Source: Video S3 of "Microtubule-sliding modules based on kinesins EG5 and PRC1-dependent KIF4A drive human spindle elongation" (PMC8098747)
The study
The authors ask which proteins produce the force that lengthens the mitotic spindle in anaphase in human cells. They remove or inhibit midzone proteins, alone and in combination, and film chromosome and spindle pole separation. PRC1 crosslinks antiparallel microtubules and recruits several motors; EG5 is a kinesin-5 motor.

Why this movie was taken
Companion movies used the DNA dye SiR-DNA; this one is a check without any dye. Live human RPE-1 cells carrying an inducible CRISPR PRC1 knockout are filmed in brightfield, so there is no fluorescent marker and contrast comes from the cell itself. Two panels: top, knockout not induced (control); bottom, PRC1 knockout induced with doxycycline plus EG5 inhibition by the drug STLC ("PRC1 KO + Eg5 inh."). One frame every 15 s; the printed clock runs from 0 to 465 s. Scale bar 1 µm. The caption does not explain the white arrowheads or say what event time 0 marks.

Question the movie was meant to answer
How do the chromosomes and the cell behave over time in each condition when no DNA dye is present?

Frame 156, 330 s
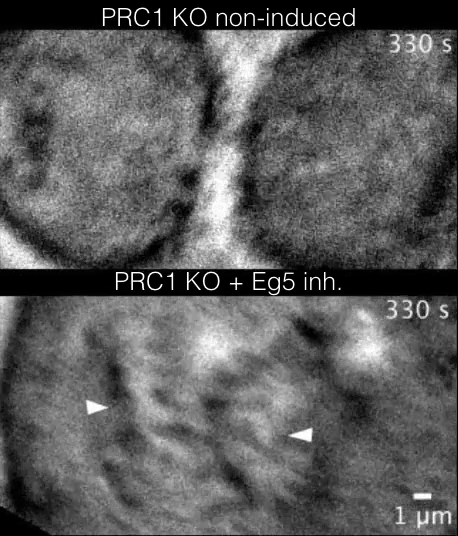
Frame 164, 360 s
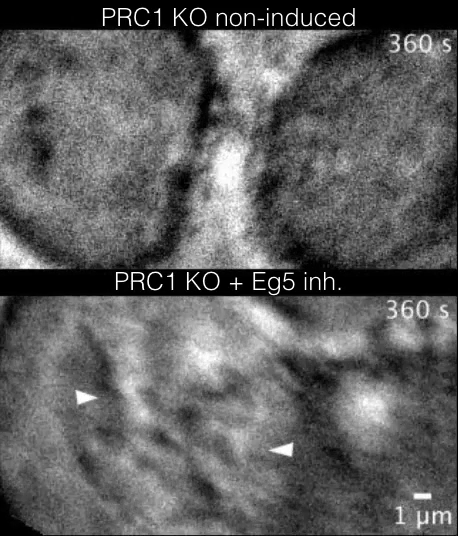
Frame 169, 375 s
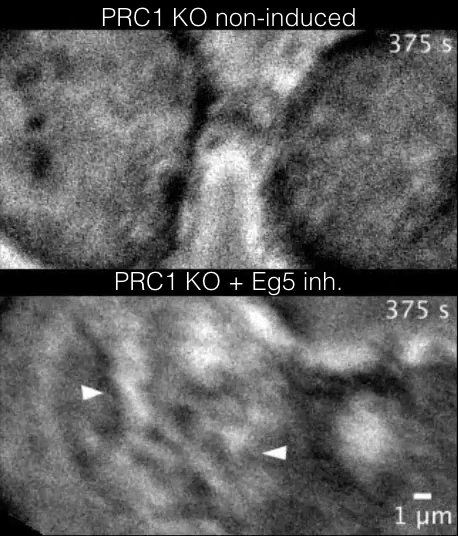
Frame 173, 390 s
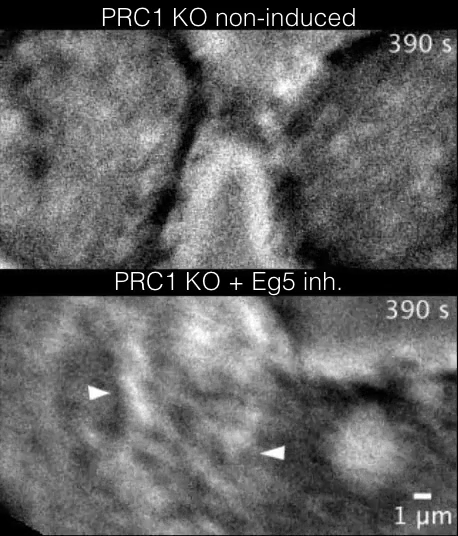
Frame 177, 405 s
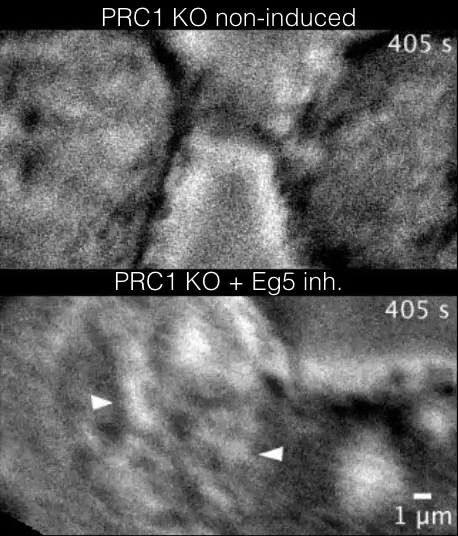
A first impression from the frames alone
Region beyond the right row flows about 10 µm while the chromosome rows barely follow, as if mechanically separate. Seen: the round bright body beyond the right row moves steadily across the panel from 330 to 435 s, by roughly 10 µm (my contact-sheet estimate). The bright body between the rows stays within about 1 µm. From about 315-330 s a tone boundary also seems to run from the notch past the right marker, with a brighter mottled area holding both rows on one side and darker cytoplasm on the other. Known: when cortical tension is unbalanced in cytokinesis, cytoplasm can surge between the two halves of a cell. Inference: the region could be a half-cell taking part in such a surge, a lobe being cut off by an out-of-plane furrow with both chromosome sets on one side, or simply a moving neighbour that underlaps the cell. The notes treat this only as deformation, but so large a differential movement deserves its own explanation.

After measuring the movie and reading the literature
The moving region is the chromosome-free daughter lobe
In one treated cell whose chromosomes fail to separate, a furrow forms to one side of both chromosome sets and a bright body in the empty half travels about 5 µm (the movie's own scale bar would say 11), an outcome the authors already show in an uncropped view of the same cell.

Three results cut the finding down. The movie's scale bar appears about twice too short: Fig. S2M's bar on the same panels is about 32 movie pixels against 16-17, and only the longer bar brings control chromosome speed near the published value (3.3 rather than 6.1 µm/min, against about 3.6). The body moved about 5 µm, not 10. Second, texture elsewhere beyond the right row moved less than the body in 7 of 7 steps, so a body moved far; a region was not shown to. Third, the chromosome half also turns: its markers tilt to about 32° by 450 s, while the image border keeps its slope.

What survives, in one cell, is a real difference. The bright body travels 171 pixels (5.3 µm) in 90 s, while the left chromosome row moves 0.4 µm net and the right 1.6 µm. A rigid turn fitted to the chromosome side explains one third of the body's path (62 of 186 pixels, 315-420 s).

What is the region? The crop cannot tell, but Fig. S2N can. Its right-hand column shows the cell uncropped at 0:00, 4:00 and 7:30. Turned by 180°, the movie matches it at all 3 times: dark spot, bright spot and cell edge; then bright body and row shapes; then the notch and marker order. This is a visual match; pixel registration could not be run. The cell has one outline at first, then two lobes with a deep furrow and both chromosome sets in one lobe. The region is thus the chromosome-poor half of the same cell, close to the reader's second alternative, with the furrow in plane but outside the crop. A neighbour is disfavoured.

The authors report this: the whole chromosome mass goes to one daughter as the furrow forms, shown in Figs 2C, 3C, 6C and S2N, in 3 of 6 cells for KIF4A depletion plus EG5 inhibition, and discussed as a route to tetraploidy. They do not track the lobe.

Cause is untested. The 3.9 µm left over may be lobe bending, a surge of cytoplasm, or the body sliding by itself. Non-body texture moved no further than rigid turning predicts at the body (62 pixels each), which weakens the surge. Videos S2 and S4 show no cell bodies, so repetition is untested. The nearest paper opened is the source itself; only the tilt and body track are additional, from one cell. I score it low.

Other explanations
1. Body moving by itself (vacuole, bleb or debris on the surface), as a contributor: about 40%. For: outruns the turn and its surroundings in 7 of 7 steps; a bright object sits at the cell margin in S2N 0:00 and 4:00. Against: flow arrows near it point the same way.
2. Cytoplasmic surge from unbalanced cortical tension, as a contributor: about 15%. For: motion left over. Against: non-body texture moves only as far as rigid turning predicts at the body (62 px each). Lobe volumes and myosin not measurable.
3. Moving neighbour underlapping the cell: about 3%. Against: single outline in S2N.
4. Display rotation or recropping as main cause: about 3%. Methods describe per-frame rotation for kymographs and montages, but border slope is constant and translation cannot make differential motion.
5. Two mechanically separate compartments: not shown; no sharp slip line seen.

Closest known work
Nearest, opened: PMC8098747 (the source). Same outcome and the same cell; left as new are only the tracked tilt and body displacement, in one cell.
PMC5177604 (opened): local ECT2 targeting gives unilateral furrows in human cells; similar one-sided furrow, but optogenetically induced and not about blocked spindle elongation.
PMC1853238 (opened): Plk1 inhibition blocks spindle elongation and cytokinesis; short spindle shared, but no furrow.
PMC4949487 (abstract only): adhesion controls furrow symmetry and spindle tilt in HeLa. PMC8490981 (abstract only): actomyosin polarises during mitotic exit.
Polar-cortex instability with cytoplasmic surging is recalled knowledge; my searches did not return its primary paper, so it was not compared.

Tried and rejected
Display rotation. Rigid turning as the whole cause: explains 62 of 186 px. Region-wide 10 µm flow: not supported. Neighbour cell: disfavoured by S2N. My own first conversion at 16 px/µm: kept only in brackets after the scale checks. Discarded: body-between-rows track after 420 s; automatic border-angle fits with residual above 3 px. A first flow script gave no output and was rerun. Not possible: pixel registration of S2N to the movie; membrane, myosin or z-stack tests; long-term fate.

